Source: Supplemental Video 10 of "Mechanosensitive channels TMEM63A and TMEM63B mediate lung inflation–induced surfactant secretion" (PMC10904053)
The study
The authors ask how alveolar type 2 (AT2) epithelial cells, which make and secrete pulmonary surfactant, sense mechanical stretch. They use ex vivo mouse lungs and isolated primary cells, with calcium imaging, patch clamp and mouse genetics.

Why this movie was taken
It belongs to a set testing calcium in primary AT2 cells (probably mouse; species not stated for this movie) grown on a fibronectin-coated elastic silicone membrane. Cells are loaded with Fluo-4 (green, brighter when cytosolic calcium rises). The membrane is stretched by moving a glass micropipette pierced into it near the cells, so cells may shift or defocus. The label reads "without apyrase": apyrase, an enzyme that breaks down extracellular ATP, is absent here and present in companion movies. Single widefield fluorescence view, 140 frames. The label says playback is 100x speed; no clock or scale bar is visible in the frames supplied, and the time of stretch is not marked in them.

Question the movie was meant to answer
With apyrase absent, does calcium in AT2 cells change in connection with stretch, and if so in which cells, when and with what pattern?

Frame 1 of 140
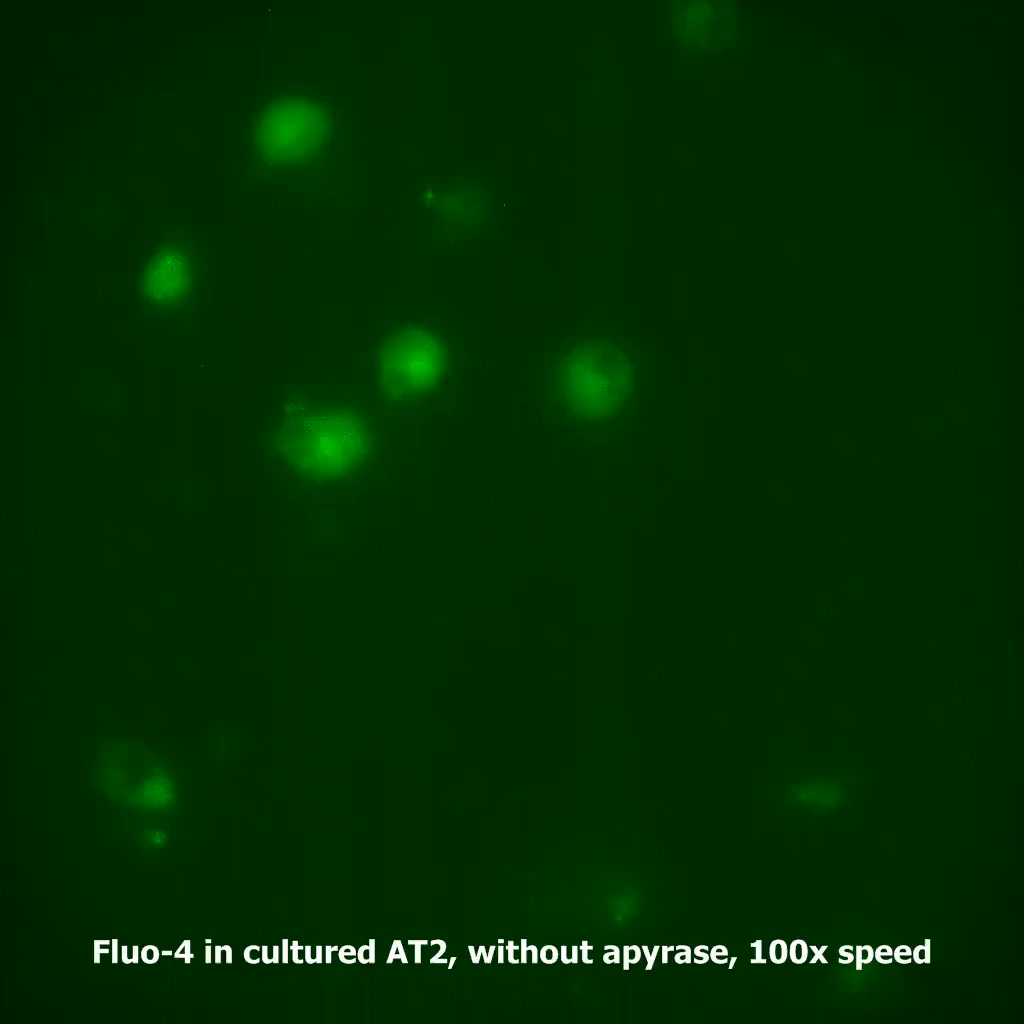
AT2 cells make surfactant, store it in lamellar bodies and release it by exocytosis when cytosolic calcium rises; in the lung, a deep breath is a strong natural trigger. From other work, stretch can raise calcium directly, through mechanically gated channels or release from internal stores, or indirectly, when strained cells release ATP that acts on purinergic receptors such as P2Y2 on themselves and their neighbours. Here the elastic membrane should pass strain to cells through their fibronectin attachments, and with no apyrase present any released ATP can persist and spread.

The cells appear to be at or near rest, though one frame cannot establish a baseline. About five rounded cells give moderate Fluo-4 signal, and several others are faint. Because Fluo-4 is a single-wavelength dye, these differences may reflect loading, cell thickness, focus or health as much as calcium, so each cell must be judged against its own later signal. The brighter centres probably mark the thickest part of the cell or the nucleus, and the dimmer patches could be dye-excluding organelles. Most cells stand apart, even the closest central pair showing a gap, so gap junctions are unlikely to link them; a shared response would point to common strain or a diffusible signal.

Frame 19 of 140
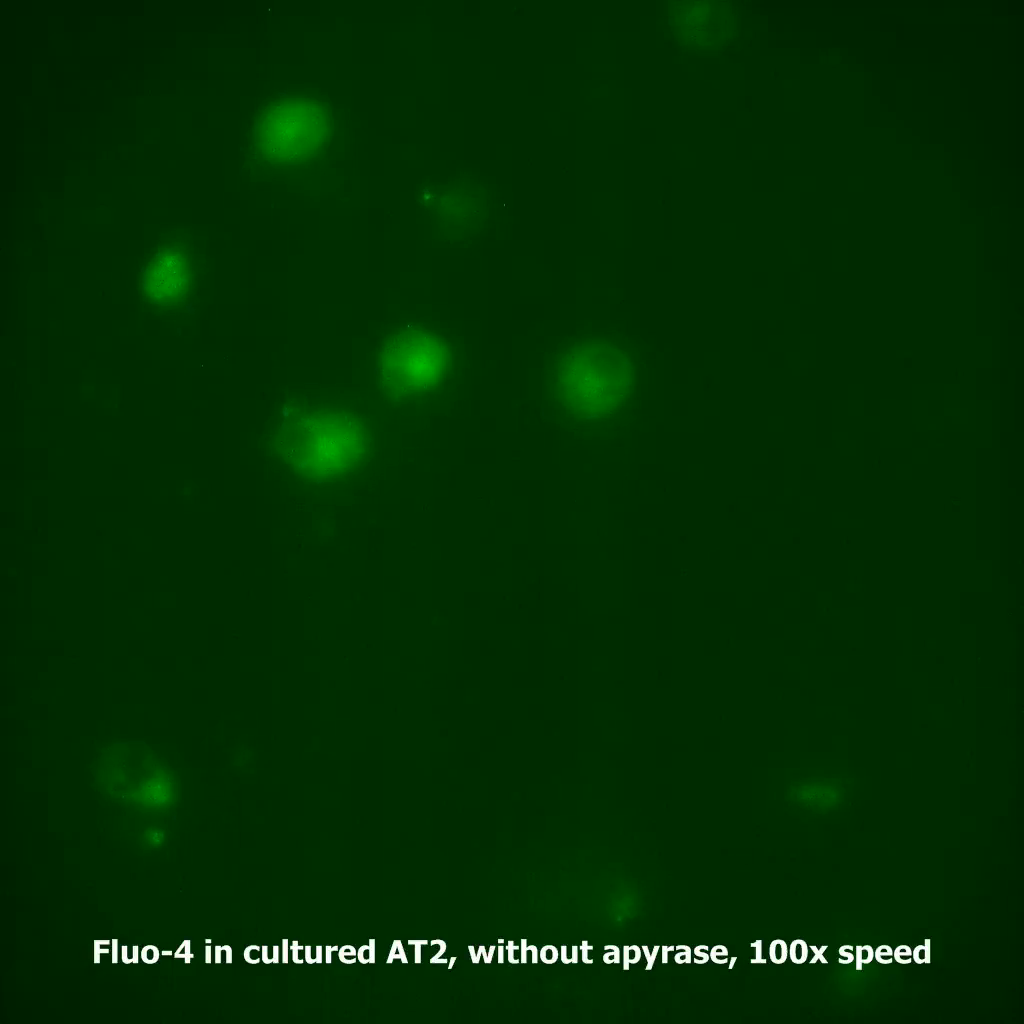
The AT2 cells hold a resting calcium level through this interval, which now gives the baseline that one frame could not. Fluo-4 in most cells stays nearly level, with a gradual dimming of several percent that could be dye bleaching or leakage. The isolated neighbour of the central pair is the one partial exception: it brightens by about 10% around frames 2 and 5 and settles by frame 7, too small and too little repeated to call signalling with confidence. No cell oscillates or passes a rise to a neighbour. At 100x playback this stretch probably covers a minute or more, so pumps such as SERCA and the plasma membrane calcium ATPase are presumably balancing leak into the cytosol, and any ATP already in the medium is not driving clear responses.

The cells also keep their spacing, so no obvious membrane stretch has occurred yet. The dark patch in the isolated cell softens and shifts slightly, more like organelle movement or a small focus change than calcium signalling. The faint cells remain silent too, so their ability to respond is still untested.

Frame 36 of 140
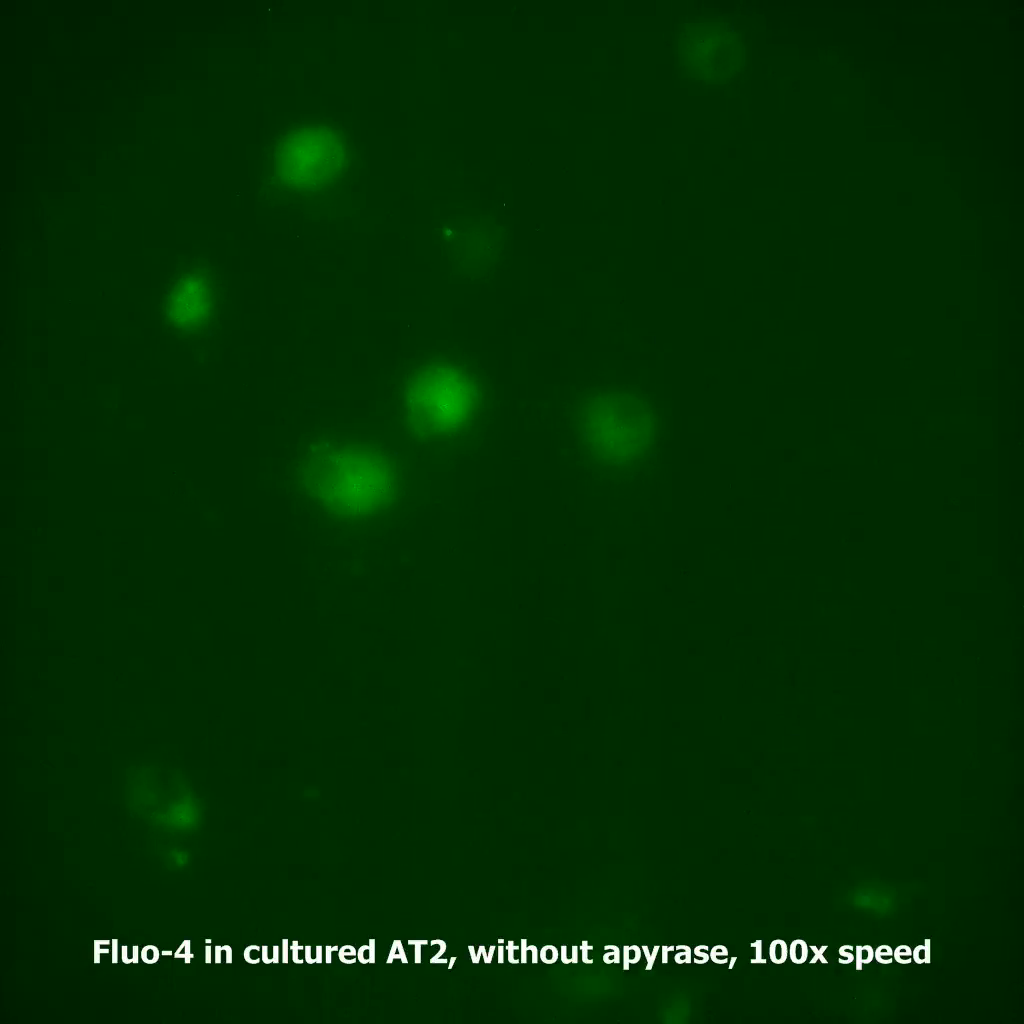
The membrane is now pulled, and the upper cell of the central pair starts a calcium rise in the same frame that the AT2 cells first move. Up to frame 33 no cell pulses; Fluo-4 only drifts down. Movement begins at frame 35, when the upper cell is about 10% above its level just before, and by frame 36 it is about 25% above it. The brightening extends from centre to rim, which a loss of focus would not produce, so calcium entering or released within this cell is the likely cause. Its partner brightens by about 9% for the single frame 34, just before visible movement; the other cells stay level or dim slightly.

Every cell is carried along through its attachments, but unequally. The low cell on the far side travels about two and a half times as far as the central pair and its gap to them widens by about 11%, while the lower-left cell travels less than the pair. This is uneven substrate strain rather than simple drift. A rise this prompt, in one cell among several moving together, would fit a mechanically gated channel or quick store release, or ATP acting locally, in a cell that is more responsive or more strained.

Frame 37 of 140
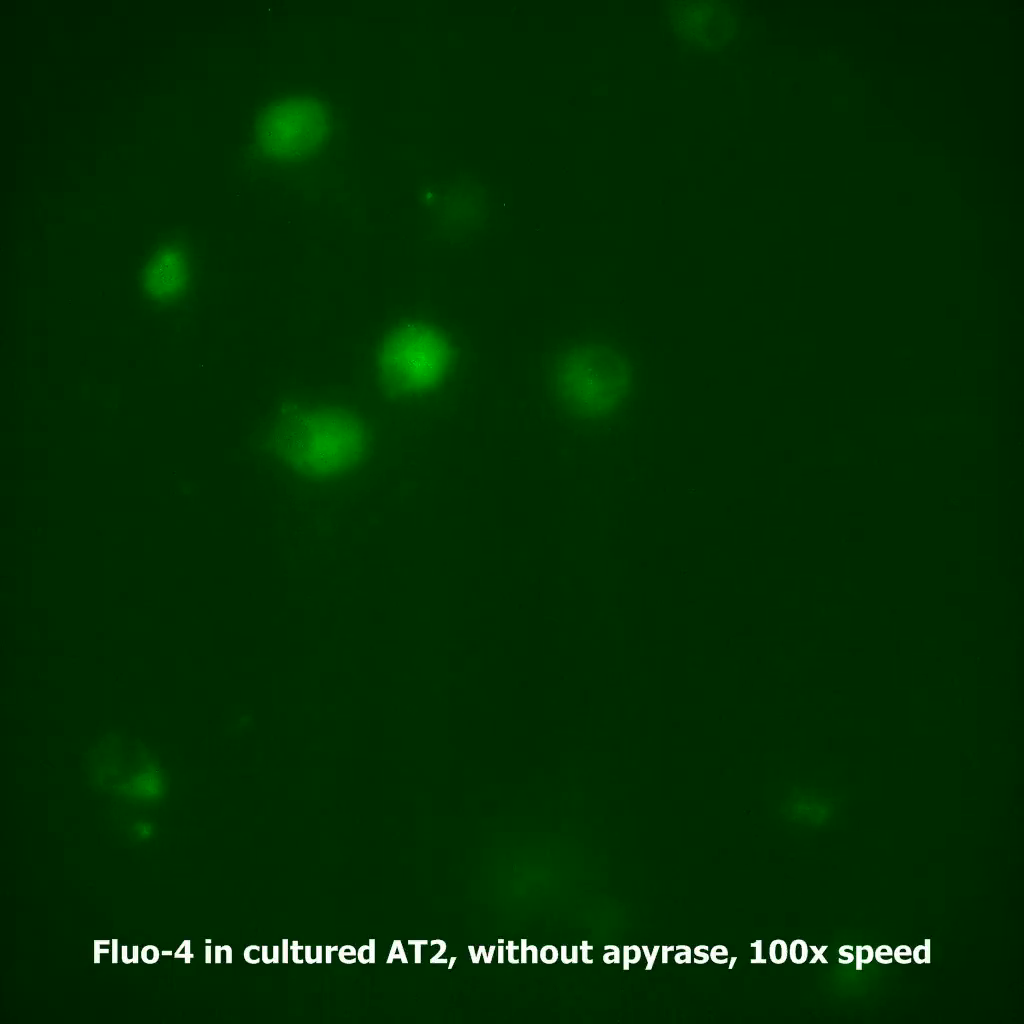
The upper cell of the central pair reaches the peak of a calcium transient as the strain on the AT2 cells is largely released. Its Fluo-4 stands nearly half again above the level it had just before the pull, over the whole cell body, hiding its dark notch. It has come back to almost the place it held at frame 33, when it was much dimmer, so focus and tilt are poor explanations. Its partner is only slightly brighter and no other cell shows a clear rise. This response began with the pull and peaked within about two frame steps; it is fast, but confined to one cell.

The membrane is probably recoiling or the pipette is being moved back. All the cells shift the same general way, and the low cell on the far side moves about twice as far as the central group, closing its gap to them by roughly 9%. The lower-left cell moves away from the pair instead, so the relaxation is uneven. The central pair changes spacing only by about 3%. Some far-moving cells look blurrier and fainter, as expected from defocus, so their dimming does not show a fall in calcium.

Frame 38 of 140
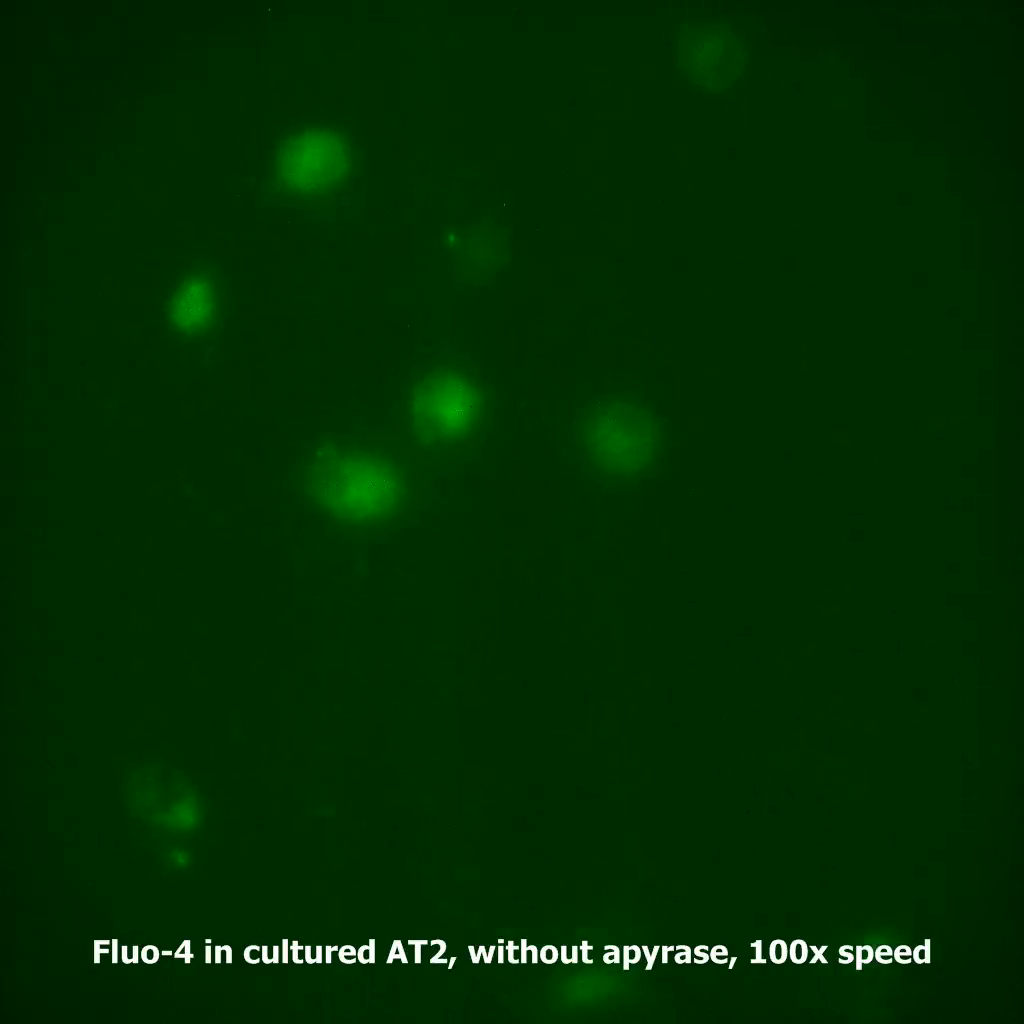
The membrane is pulled again, and the calcium transient in the upper cell of the central pair collapses within this one frame step. Its Fluo-4 drops to about its level just before the first pull and its dark notch returns, so calcium has been cleared quickly, presumably by SERCA and the plasma membrane calcium ATPase. The second pull does not renew the rise, which suggests that a strained cell is not simply letting calcium in whenever it is pulled; the cell may be refractory, its channels may have inactivated, or its stores may need refilling.

The AT2 cells are therefore experiencing at least a second strain rather than one stretch and release. They all move the same general way, but the low cell on the far side travels about two to three times as far as the central group, and its distance from it grows by roughly 13-15%. Several gaps among the upper cells widen by about 5%, while the central pair moves slightly closer. No other cell shows a clear rise with this pull, so any ATP released by the first transient has not produced a visible response in the neighbours.

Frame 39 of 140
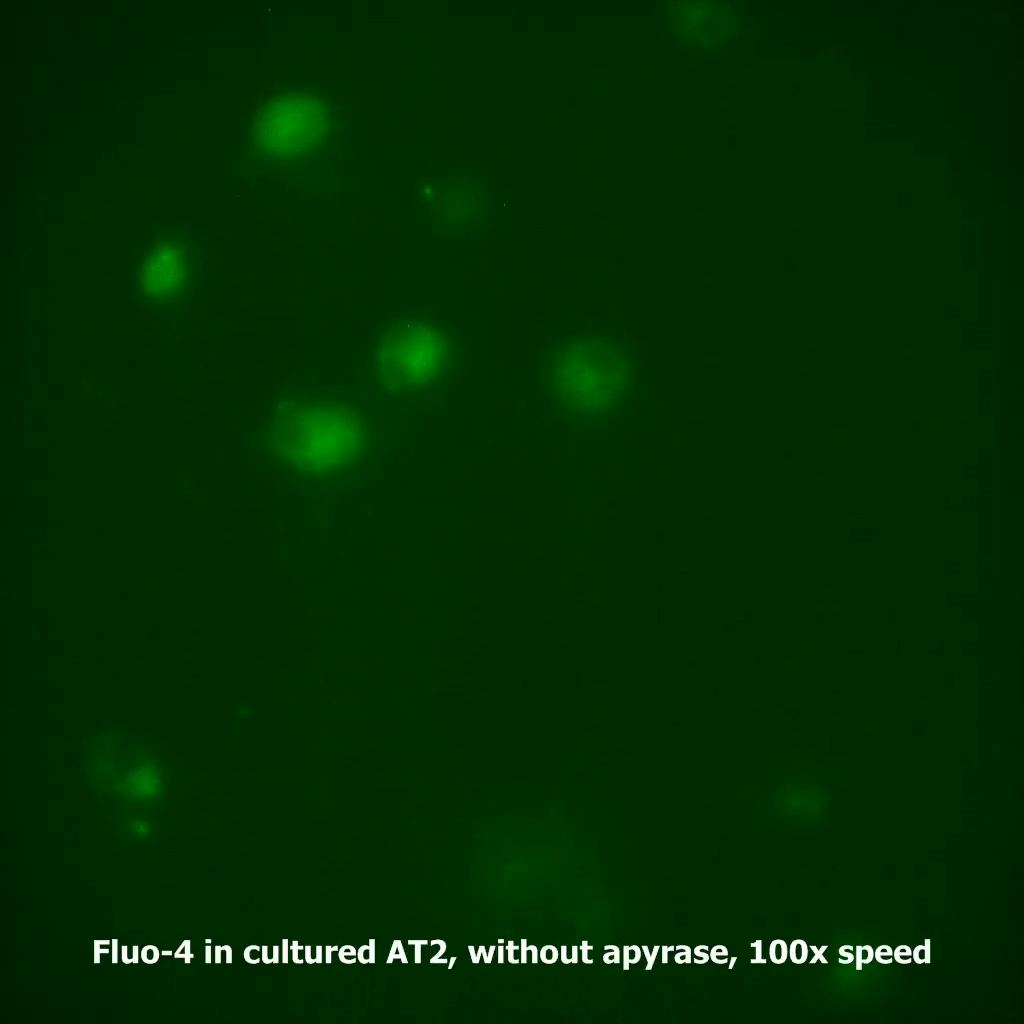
The second pull on the AT2 cells is now largely released, so the membrane appears to be cycling between stretched and relaxed states. All the cells move together, but the one low in the field on the far side travels more than twice as far as the central pair, and its gap to the pair shrinks by roughly 13%, reversing the last pull. The top cell also ends about 6% closer to the pair, while the lower-left cell's gap widens by about 4%, so the strain differs with place and direction.

Cytosolic calcium is quiet again. The upper cell of the pair settles slightly lower, a little under its level before the first pull, so its transient has fully ended. In the lower cell, Fluo-4 looks more concentrated on one side and the dim region is more distinct, while the isolated neighbour's centre is slightly clearer; refocusing or tilt during movement could cause these. One of two pulls has thus been met by a transient in one cell, and neither by a shared response. A delayed one, for instance through accumulating ATP, remains possible.

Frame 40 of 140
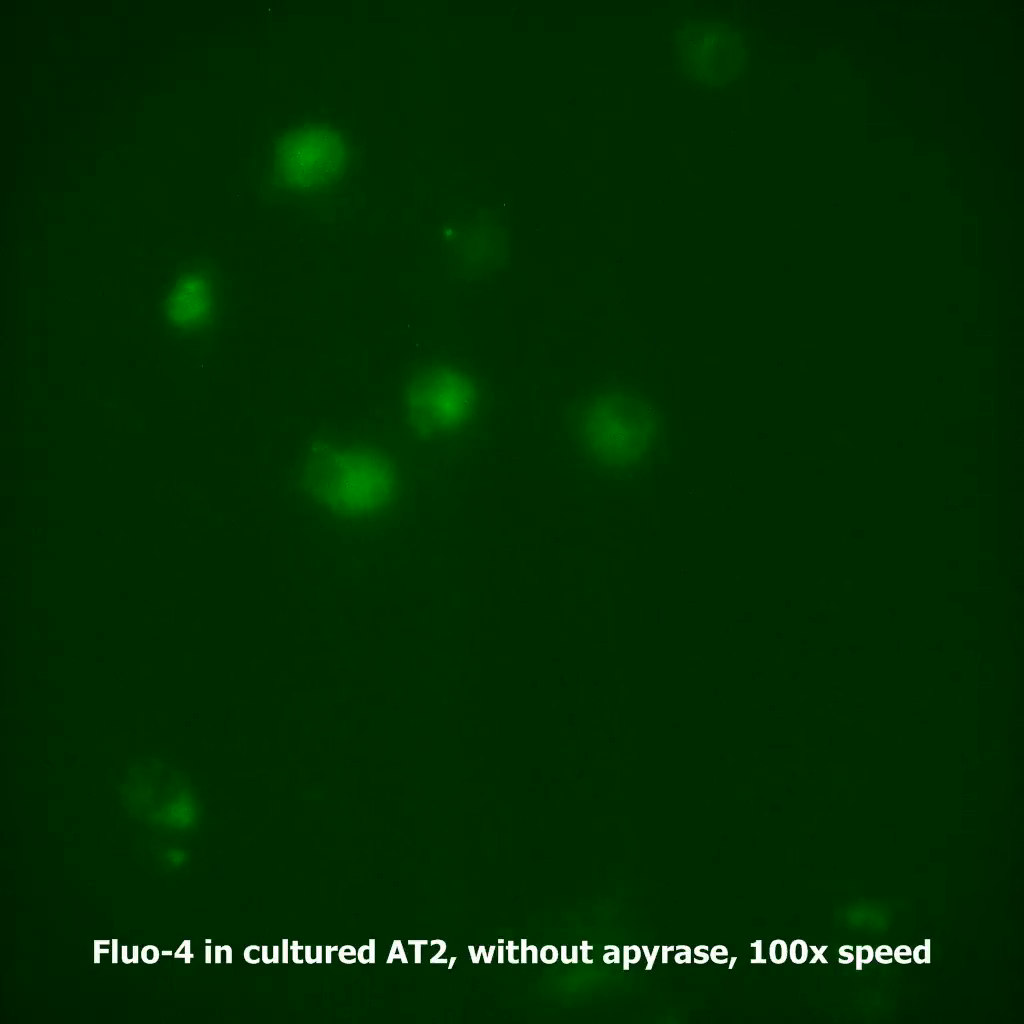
The AT2 cells are being pulled a third time, so the membrane is still cycling between stretched and relaxed. All the cells are carried the same general way, but the one low on the far side travels more than twice as far as the central pair, and its gap to the pair widens by roughly 12%. The top cell's gap to the pair grows by about 5%, undoing the last release.

The pair itself draws about 4% closer, as it did in the second pull. Because these two cells sit side by side across the pull, this fits a sheet narrowing sideways as it lengthens, and their spacing says little about stretch along the pull.

No cell shows a clear rise in Fluo-4 with this pull; the small changes look like blur. The upper cell of the pair, which fired with the first pull, does not fire with this one, so strain alone does not trigger it each time. Delayed signalling, for instance through accumulating ATP, remains untested.

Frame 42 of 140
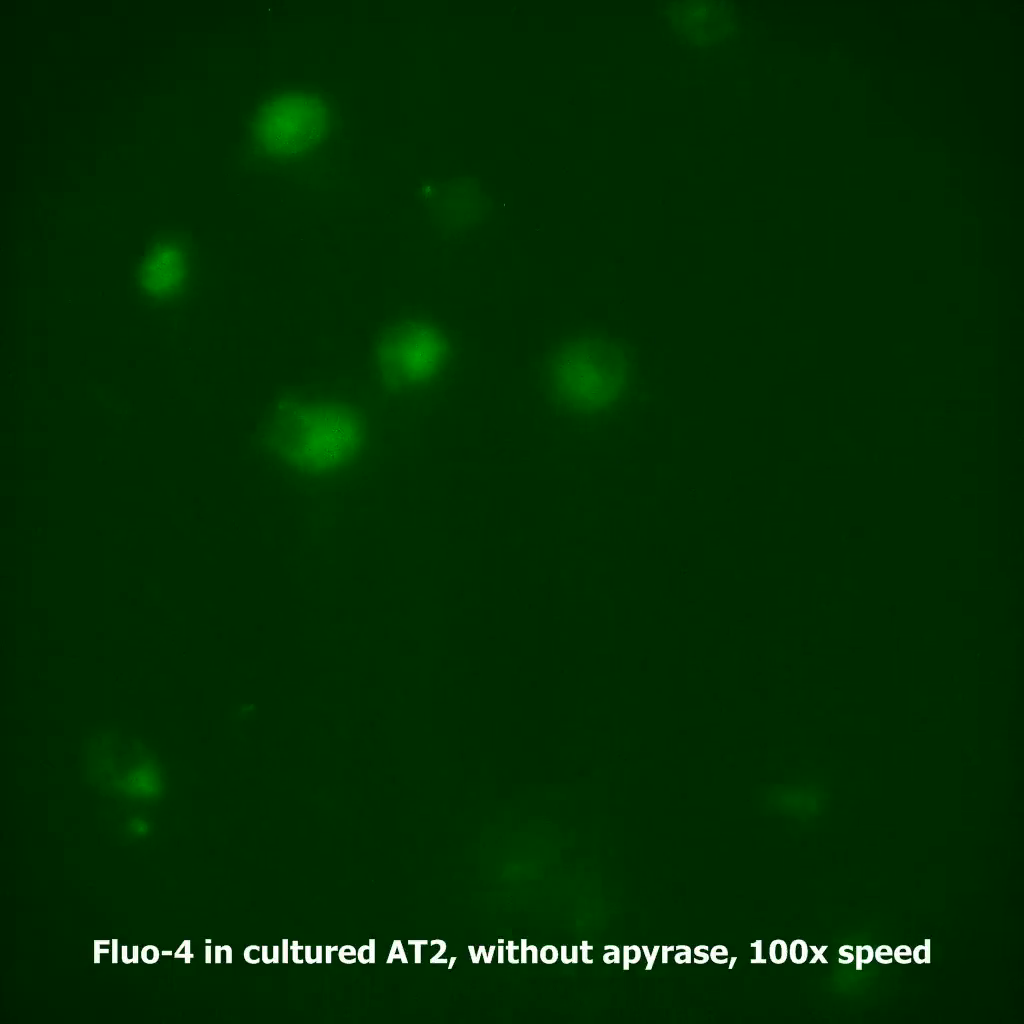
The third pull on the AT2 cells is now being released, and more gradually than before. Earlier releases showed within one frame step, whereas this one is spread about evenly over two. The cell low on the far side moves more than twice as far as the central pair, closing its gap to the pair by roughly 11%, and the top cell's gap closes by about 5%.

The pair, lying across the pull, moves about 3-4% apart. This strengthens the idea that the sheet narrows sideways when stretched and widens again as it relaxes, so cells probably experience lengthening in one direction and mild compression in the other.

Cytosolic calcium stays near baseline. The top cell's Fluo-4 looks slightly more even and the low far-side cell fainter, changes that defocus could produce. The upper cell of the pair remains quiet after its single transient, so the slow release does not reactivate it. At this playback speed each step probably spans seconds, so a very brief transient could be missed, but no sustained or spreading rise follows the three pulls so far.

